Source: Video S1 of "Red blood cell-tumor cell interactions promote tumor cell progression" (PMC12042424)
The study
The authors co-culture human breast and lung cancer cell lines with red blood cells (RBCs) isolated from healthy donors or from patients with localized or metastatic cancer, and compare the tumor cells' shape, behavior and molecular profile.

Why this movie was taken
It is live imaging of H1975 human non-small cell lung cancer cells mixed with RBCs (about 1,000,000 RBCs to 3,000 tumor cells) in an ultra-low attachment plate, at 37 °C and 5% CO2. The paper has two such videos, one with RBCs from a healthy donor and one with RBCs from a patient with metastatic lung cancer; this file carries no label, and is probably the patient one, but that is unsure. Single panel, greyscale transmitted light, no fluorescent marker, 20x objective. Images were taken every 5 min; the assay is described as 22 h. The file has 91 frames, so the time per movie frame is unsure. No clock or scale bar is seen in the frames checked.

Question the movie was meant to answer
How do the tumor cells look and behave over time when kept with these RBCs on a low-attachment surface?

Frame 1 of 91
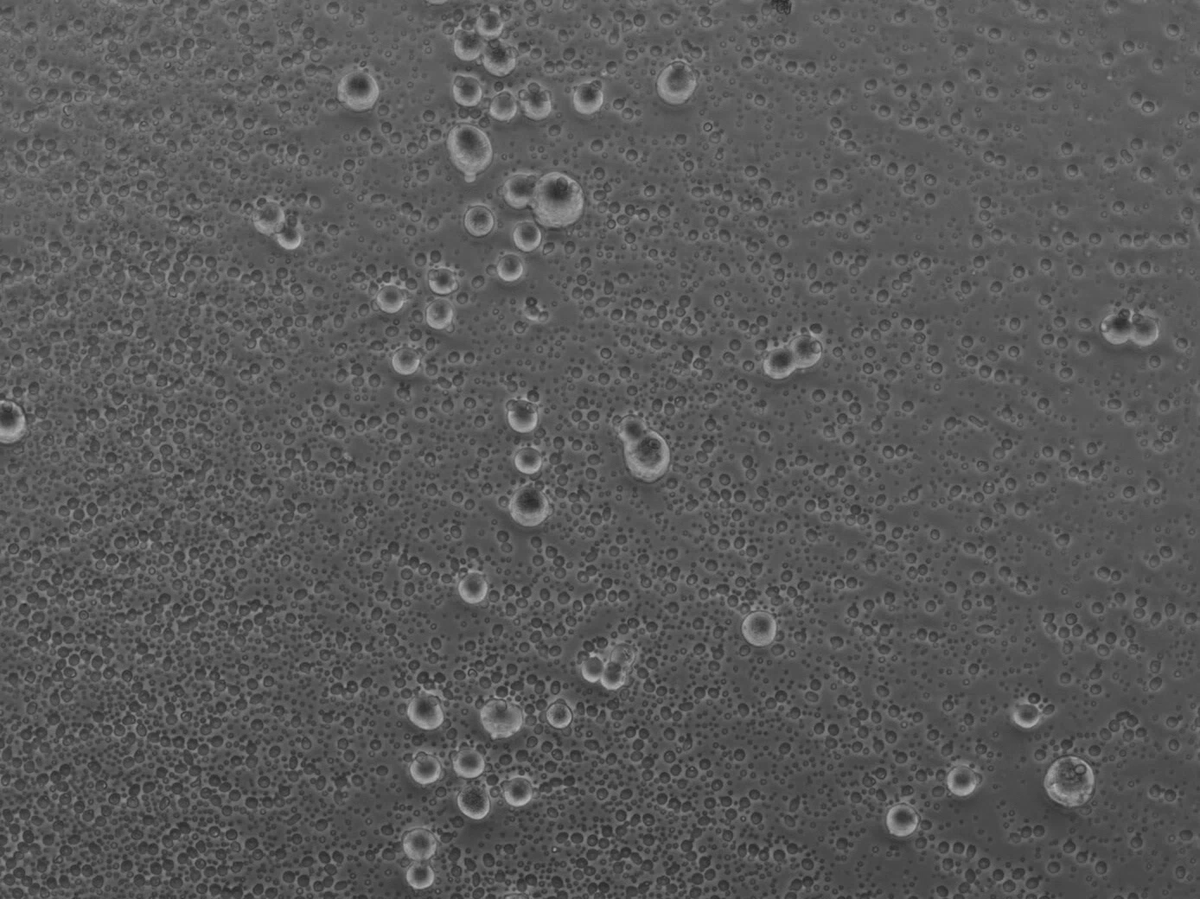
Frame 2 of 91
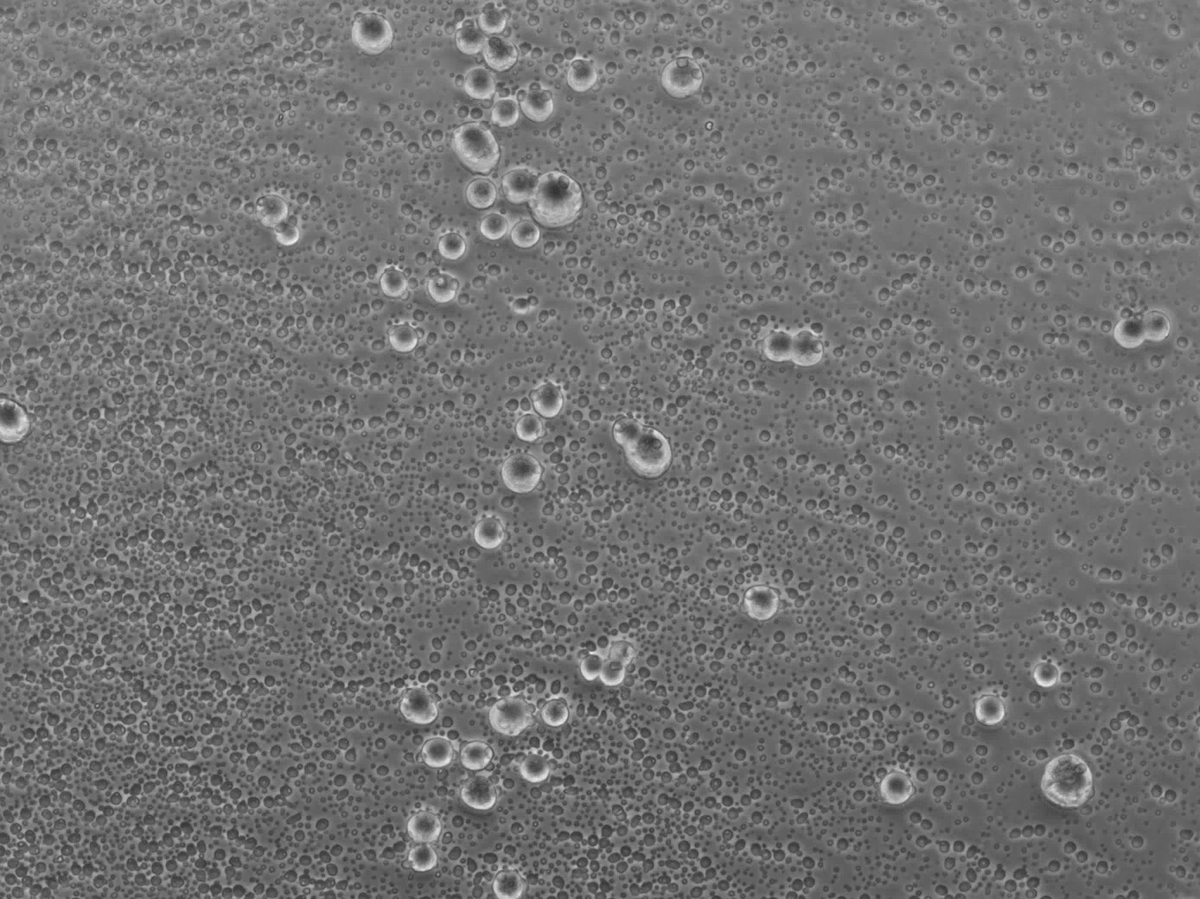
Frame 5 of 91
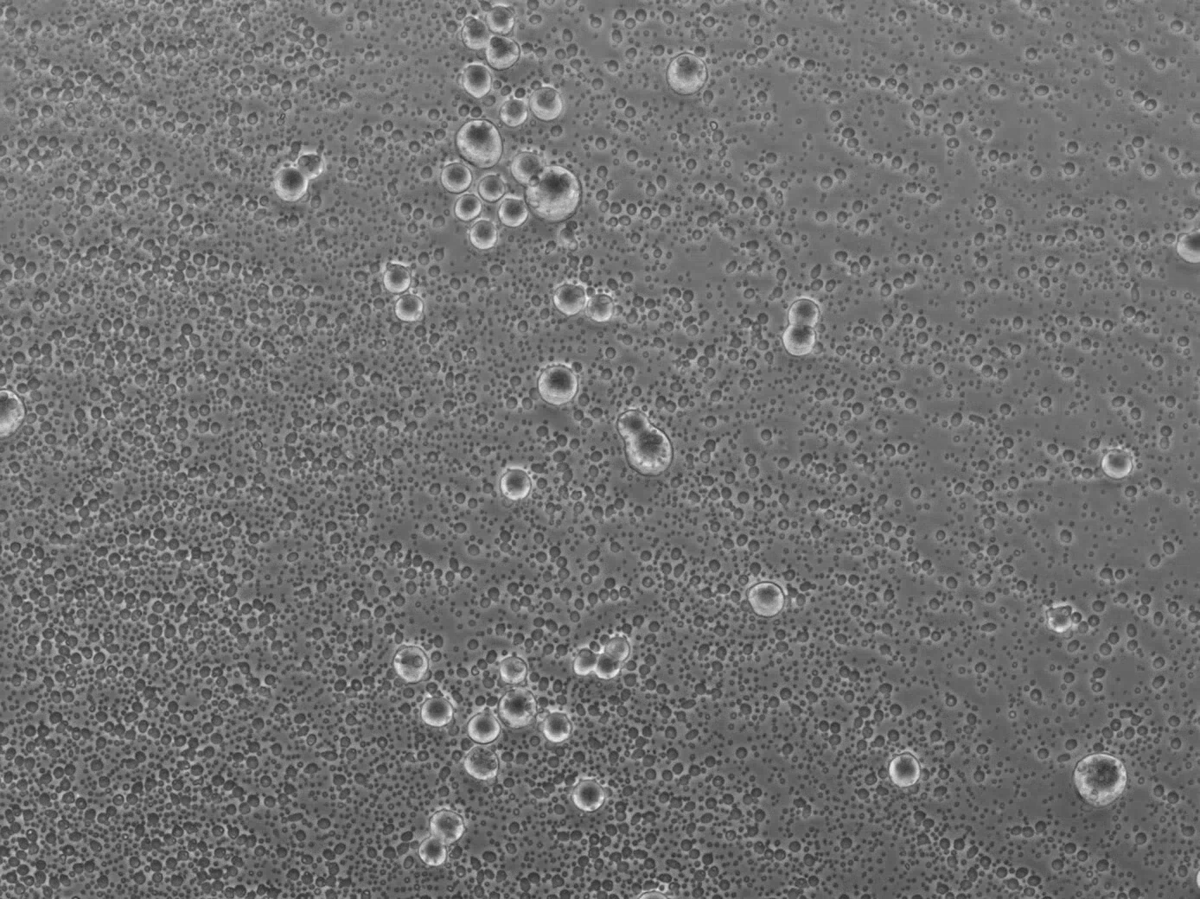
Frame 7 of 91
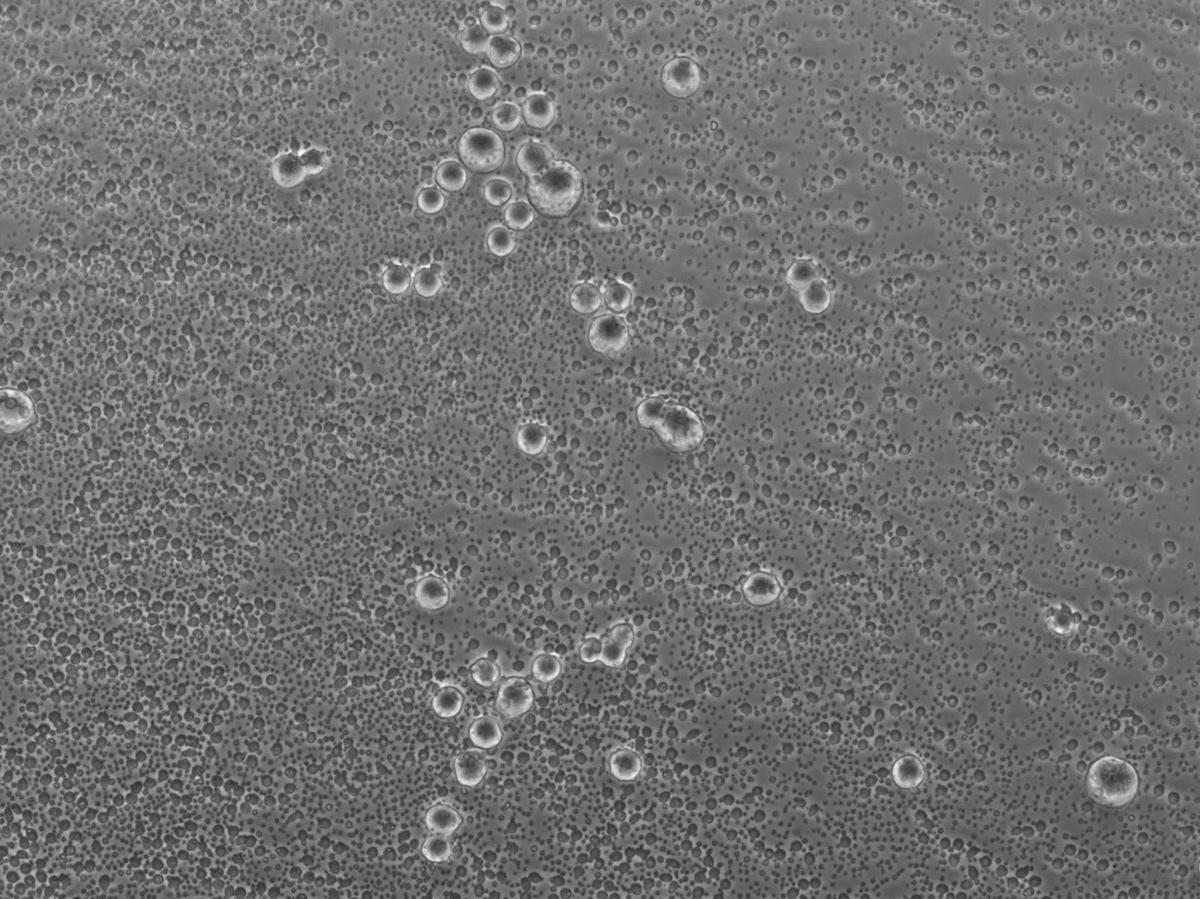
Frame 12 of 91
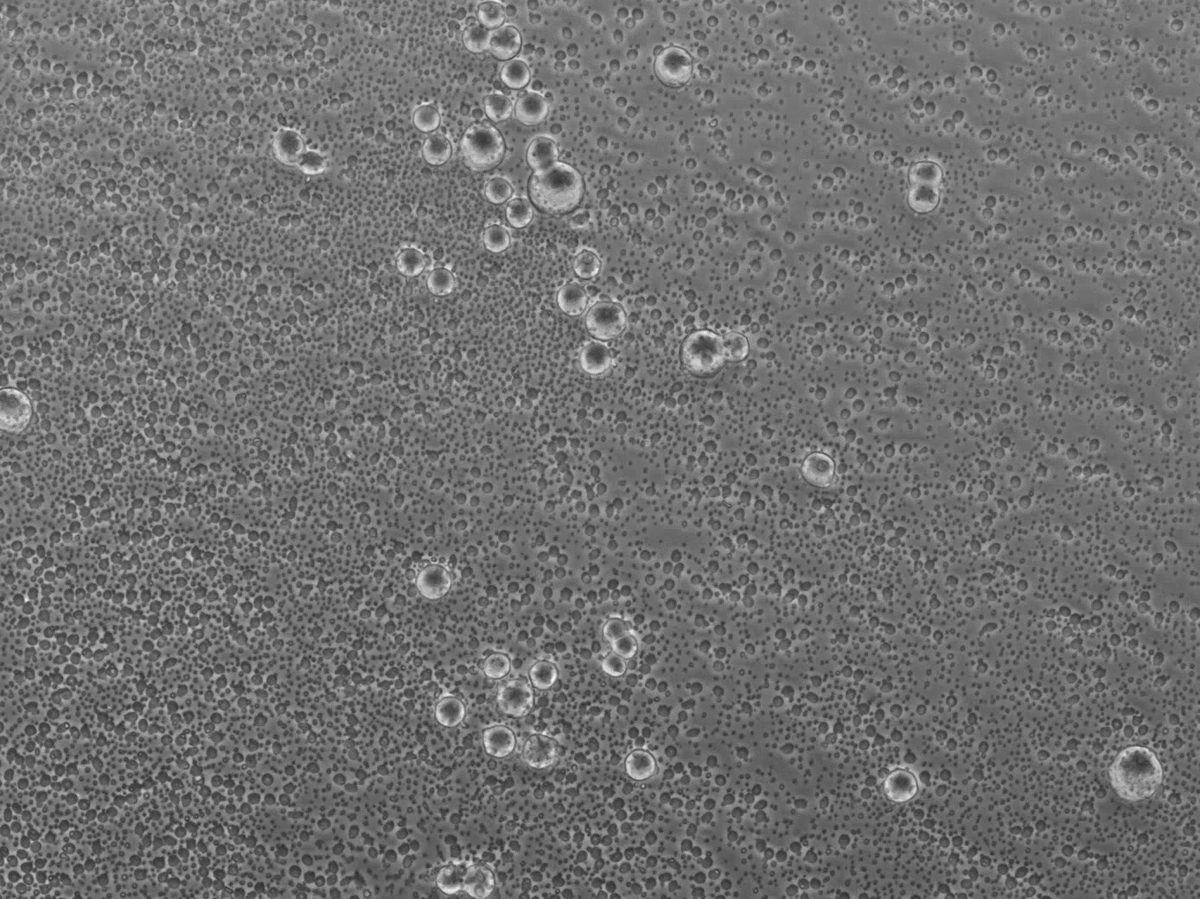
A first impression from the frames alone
Very numerous ~3 µm particles accumulate in a nominal red cell preparation. Frames: the small dots become abundant between frames 1 and 13 and eventually outnumber the red cells locally; later they are absorbed into the carpet. The background mentions only red cells and tumor cells. Inference: platelet carry-over is likely, though red cell vesicles or other particles are possible. If preparations differ in this contaminant, it could confound healthy versus patient comparisons of tumor cell shape and gene expression.

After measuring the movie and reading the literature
Platelet-sized particles crowd the patient red-cell movie
In the one movie of lung cancer cells with a metastatic patient's red cells, unlabelled platelet-sized particles outnumber the red cells several-fold and many flatten onto the plate, while they are rare in the one healthy-donor movie; whether they cause the cancer cells to spread is untested.

What cannot be tested comes first: nothing is stained, so what the particles are is inferred, and no experiment removes them, so what they do is unknown. There is one movie per condition.

What is seen is plain. In the patient movie, the spaces between red cells hold uniform dark dots half a red-cell diameter wide, roughly 3-6 per red cell after allowing for segmentation error. The first reader was right that they are very numerous, but they already outnumber the red cells in frame 1. The field-wide rise of 1.55-fold is almost matched by red cells (1.47-fold) as the image sharpens; a sparse region shows some excess (1.84 against 1.44), so late settling is possible.

The healthy-donor movie, identified by Fig. 1E, lacks the lawn. My first count there was circular and is withdrawn. A corrected test for isolated discs finds 93-157 in 8 of 8 control frames against 2,326-3,338 in 4 of 4 patient frames; 191 or more of 500 dots pasted into the control are recovered at JPEG quality 20 with realistic contrast, leaving at least about a 13-fold difference at frame 7.

From frame 13 the dots smear into a mottled layer, first at bottom centre and then outward, in 88 of 108 tiles; 20 tiles never convert. Tumour cells spread over the same period, and bare patches open with particles heaped at their rims. Size, plateau and flattening favour platelets, about 75%.

Several measurements go against the simple story. The particle ratio is far beyond whole blood, so it means enrichment rather than ordinary carry-over; the cited protocol reports 0.053% platelets. Immobilisation occurs in the control too. Where dots remain discrete, tumour cells spread anyway: a left-edge cell by frame 40 and an upper-left pair by frames 52-60. The control has only about 1-7 tumour cells per sampled frame, one of them oval late on. Fig. 1A shows no obvious lawn, so other preparations may be clean. I therefore put a causal role at about 0.3-0.4 and claim nothing about the other donors.

The searched text and supplement report no platelet check. Platelet effects on tumour cells by direct contact are known, as is leftover platelet contamination of red cells; the nearest paper, from the same group, lists CD41 and CD61 among patient-altered proteins. New is only this instance.

Decisive test: CD41/CD235a counts per preparation, then platelet-depleted red cells against matched platelets alone.

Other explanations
1) RBC vesicles/fragments from storage or freeze-thaw (about 16%). For: supplement allows glycerol-frozen RBCs with salt thaw and 200 g spins, spins that would tend to lose platelets (inference); enrichment ratio needs no platelet source. Against: vesicles usually <1 um (established knowledge); uniform size; flattening. 
2) Bacteria or yeast (about 5%). Against: plateau, then fewer, no chains or buds seen. 
3) Tumour-cell debris (<2%). Against: thousands of dots versus tens of tumour cells at frame 1. 
4) Artefact or control compression hiding dots (about 2%). Against: adherent discrete objects; pasted dots recovered in control at q20 or better. Half-contrast dots would be missed more often. 
5) Authors' reading, patient RBCs cause spreading, or a common cause such as plasma protein coating the plastic. Not excluded. For: in regions where dots stay discrete tumour cells also spread: a left-edge cell by fr40, its tile losing dots only at fr47, and an upper-left cell pair by fr52-60. All examples I checked there go against a strict need for local flattening; discrete adherent particles still touch them. 
6) Unequal fields. The patient field has tens of tumour cells; sampled control frames show about 1-7, and one low-field cell in frames 80-95 is oval or flattened. The patient field also has more RBCs. So 'no spreading in the control' rests on very few cells.

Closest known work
Nearest opened: PMC9713370 (keyword passages), same group's RBC protocol: 1700 g spin, mean platelets 0.053%, yet CD41 and CD61 among proteins differing in patients. Same: hint of platelet material in patient RBC fractions. Differs: lysate proteomics, judged negligible, no tumour co-culture. 
PMC13532214 (opened, keyword): density-based RBC isolation leaves WBC/platelets that disturb experiments; general method paper. 
PMC7851124 (opened, keyword): patient platelets by direct contact raise gastric cancer migration, invasion, adhesion and EMT genes; no RBCs. 
Not opened, abstracts only: PMC6836423 (platelets, MCF-7 invasion/EMT); PMC10969421 (thrombocytosis in lung cancer); PMC7281675, PMC4776100 (platelet spreading). 
Left as new: only that this study's patient movie carries a dense particle lawn its healthy-donor movie lacks.

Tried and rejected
A check gave no output. A check detector over-segmented RBC rims. A check detector kept for the time course; its control hits (920-1,405) sit on RBC edges in the overlay. A check's 'RBC-free area' count of 0 was circular, because the mask excluded any pixel differing from background, dots included, while the injection test ran unmasked: withdrawn. A check's replacement mask failed on both movies (18-24 control hits per 1e4 px, on RBC rims; main 73-104). A check's isolated-disc test with matched injection replaces them. Automatic scoring of round tumour cells failed, so spreading is by eye, with no timing statistic. Correlation map noisy and not specific.

